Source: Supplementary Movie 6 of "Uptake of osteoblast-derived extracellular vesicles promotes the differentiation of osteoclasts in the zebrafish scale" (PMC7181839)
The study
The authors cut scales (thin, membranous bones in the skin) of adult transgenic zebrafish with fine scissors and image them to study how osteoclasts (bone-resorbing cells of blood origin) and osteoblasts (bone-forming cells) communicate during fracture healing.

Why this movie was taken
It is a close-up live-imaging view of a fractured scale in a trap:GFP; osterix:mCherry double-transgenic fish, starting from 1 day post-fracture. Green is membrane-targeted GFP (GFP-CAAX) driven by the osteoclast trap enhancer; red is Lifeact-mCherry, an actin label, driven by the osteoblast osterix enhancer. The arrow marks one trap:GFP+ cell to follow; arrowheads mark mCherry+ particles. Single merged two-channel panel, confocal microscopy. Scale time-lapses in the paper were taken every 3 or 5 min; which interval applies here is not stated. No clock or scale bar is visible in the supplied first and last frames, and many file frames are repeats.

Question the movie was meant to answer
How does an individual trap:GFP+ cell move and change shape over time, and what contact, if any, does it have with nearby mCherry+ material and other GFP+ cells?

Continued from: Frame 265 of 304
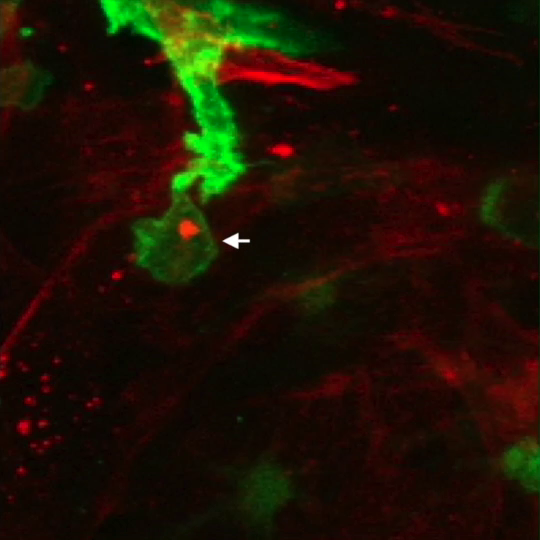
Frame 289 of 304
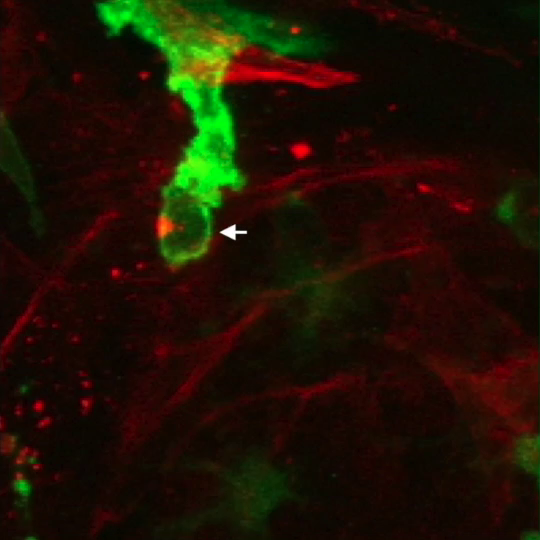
The followed trap:GFP+ cell and the large trap:GFP+ cell or group have turned a fingertip contact into a broad junction, as expected if adhesion is progressing toward fusion. The large cell's hooked finger first thickened into a block against the followed cell, and the gap beside it then closed. Meanwhile the followed cell resorbed its flank ruffles, apart from a brief spike, and drew up into a small oval, with GFP brightening at its rear rim first. Rear contraction probably pulls it forward and concentrates its membrane.

Late on, most of its rim brightened. This could be GFP-rich membrane arriving from the neighbour through a fusion opening, but compaction or overlap would look similar. A step in GFP brightness persists, so fusion is more plausible but unproven.

The osteoblast particle travelled inside the outline, then shifted to the flank away from the arrow, leaving a small mCherry+ dot inward. It may be internal cargo pushed aside, but its marginal position weakens my case for completed engulfment.

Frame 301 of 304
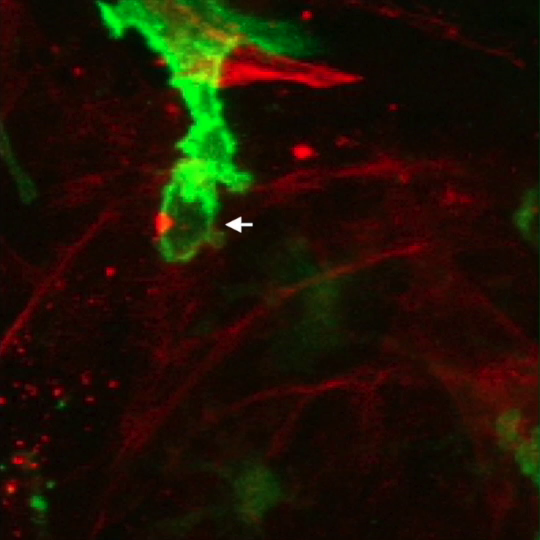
The followed trap:GFP+ cell and the large trap:GFP+ cell or group have deepened their junction between two successive images, making fusion more plausible. Bright GFP membrane now runs from the large cell down both flanks of the followed cell, and the former straight step in brightness has become a ragged boundary partway along its body. This could be membrane mixing through a fusion opening. However, a lipid-anchored GFP should spread over so small a cell within minutes, and the rear rim stays dimmer, so any opening is probably narrow or very recent. The large cell may instead be spreading over its neighbour. Without a cytoplasmic or nuclear label, fusion remains unproven.

Meanwhile the large cell's arm narrowed above the junction and pushed out a side knob, while the followed cell raised a small, dim rear lobe, probably a bleb or ruffle.

The osteoblast particle stays at the flank, with the GFP+ rim crossing it and its outer part bulging past the rim, and the inward mCherry+ dot has faded. It is carried along with the cell. It could be tethered in an open cup, or be cargo pressed against the membrane at another depth; its earlier place deep within the outline keeps uptake possible, so this position alone does not decide between them.

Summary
In this healing scale, trap:GFP+ cells of blood origin work among actin-rich osteoblast processes and mCherry+ osteoblast fragments or vesicles. The followed cell first probed beside an osteoblast process (frames 1–81), repeatedly extending and rounding up, probably through alternating actin-driven protrusion and contraction, while its body crept nearly half a cell width toward the debris. It then handled particles: a thin arm reached a small one by frame 81, which lay within its outline at 97–105 and was no longer visible at 121. It touched a larger particle, withdrew, touched again and partly wrapped it (105–177), while its body slid back and then forward. By frame 201 it had put out a long arm with a forked tip and begun moving toward the large trap:GFP+ cell or group, whose arm already rested at the intervening fibres. The gap closed in steps, nearly to contact at 241, reopening slightly at 249; a finger from the large cell met the tip by 265, and a broad junction formed by 289. By 301 bright membrane ran from the large cell down both flanks of the followed cell, which carried the larger particle at its side. The file holds 38 distinct images, so at 3 or 5 min each it would span about 1.9 or 3.1 h; without the exact interval or a scale, speeds cannot be given.

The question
The movie answers partly. Movement and shape are clear: the cell alternates lobed, rounded and elongated forms with small excursions (frames 1–177), then polarizes and advances to the large GFP+ cell (201–301). Contact with mCherry+ particles is also clear, repeated and often reversible (81–217, 249–301). Engulfment is likely for the small particle (81–105), but its fate is unknown. The larger one looked enclosed at 265–281, yet straddled the margin at 301, so both uptake and partial wrapping remain possible. Contact with the other GFP+ cell is well supported from 265, and broad contact surfaces are a common prelude to osteoclast fusion in other systems (PMC7554939). Fusion is plausible at 289–301 but unproven from this view, because a brightness difference persists and neither depth, nuclei nor cytoplasm is resolved. The authors' legend reads the sequence as engulfment followed by fusion, and they report single-plane images placing an mCherry+ particle in the cytoplasm; this merged view is consistent with that but cannot establish it alone.

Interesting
1. The approach was one-sided: the followed cell did nearly all the closing, while the large cell's tip stayed at the fibres until it sent out a side fringe and finger at close range (201–265). Osteoclast fusion partners are known to differ in mobility (PMC7554939). The large cell may attract the small one, or the fibres may guide it. I am confident of the asymmetry, unsure of the cause. Tracking many pairs against randomized controls, with fibre ablation or chemokine-receptor inhibition, would test it.

2. The osteoblast process crossing the large GFP+ cell changed from a thin, bulb-tipped strand to an actin-rich sheet and wedge (57–301). Contact may trigger osteoblast spreading, or it may be ordinary motility. I am confident of the change, not of its cause. Comparing processes with and without GFP+ contact, or after osteoclast ablation, would help.

3. The followed cell's polarized advance came after prolonged particle handling. Osteoblast material may prime it for migration or fusion. One cell gives only low confidence. Isolated mCherry+ particles could be given to sorted trap:GFP+ cells, scoring motility and fusion, with uptake blocked as a control and nuclear and cytoplasmic labels imaged in depth.

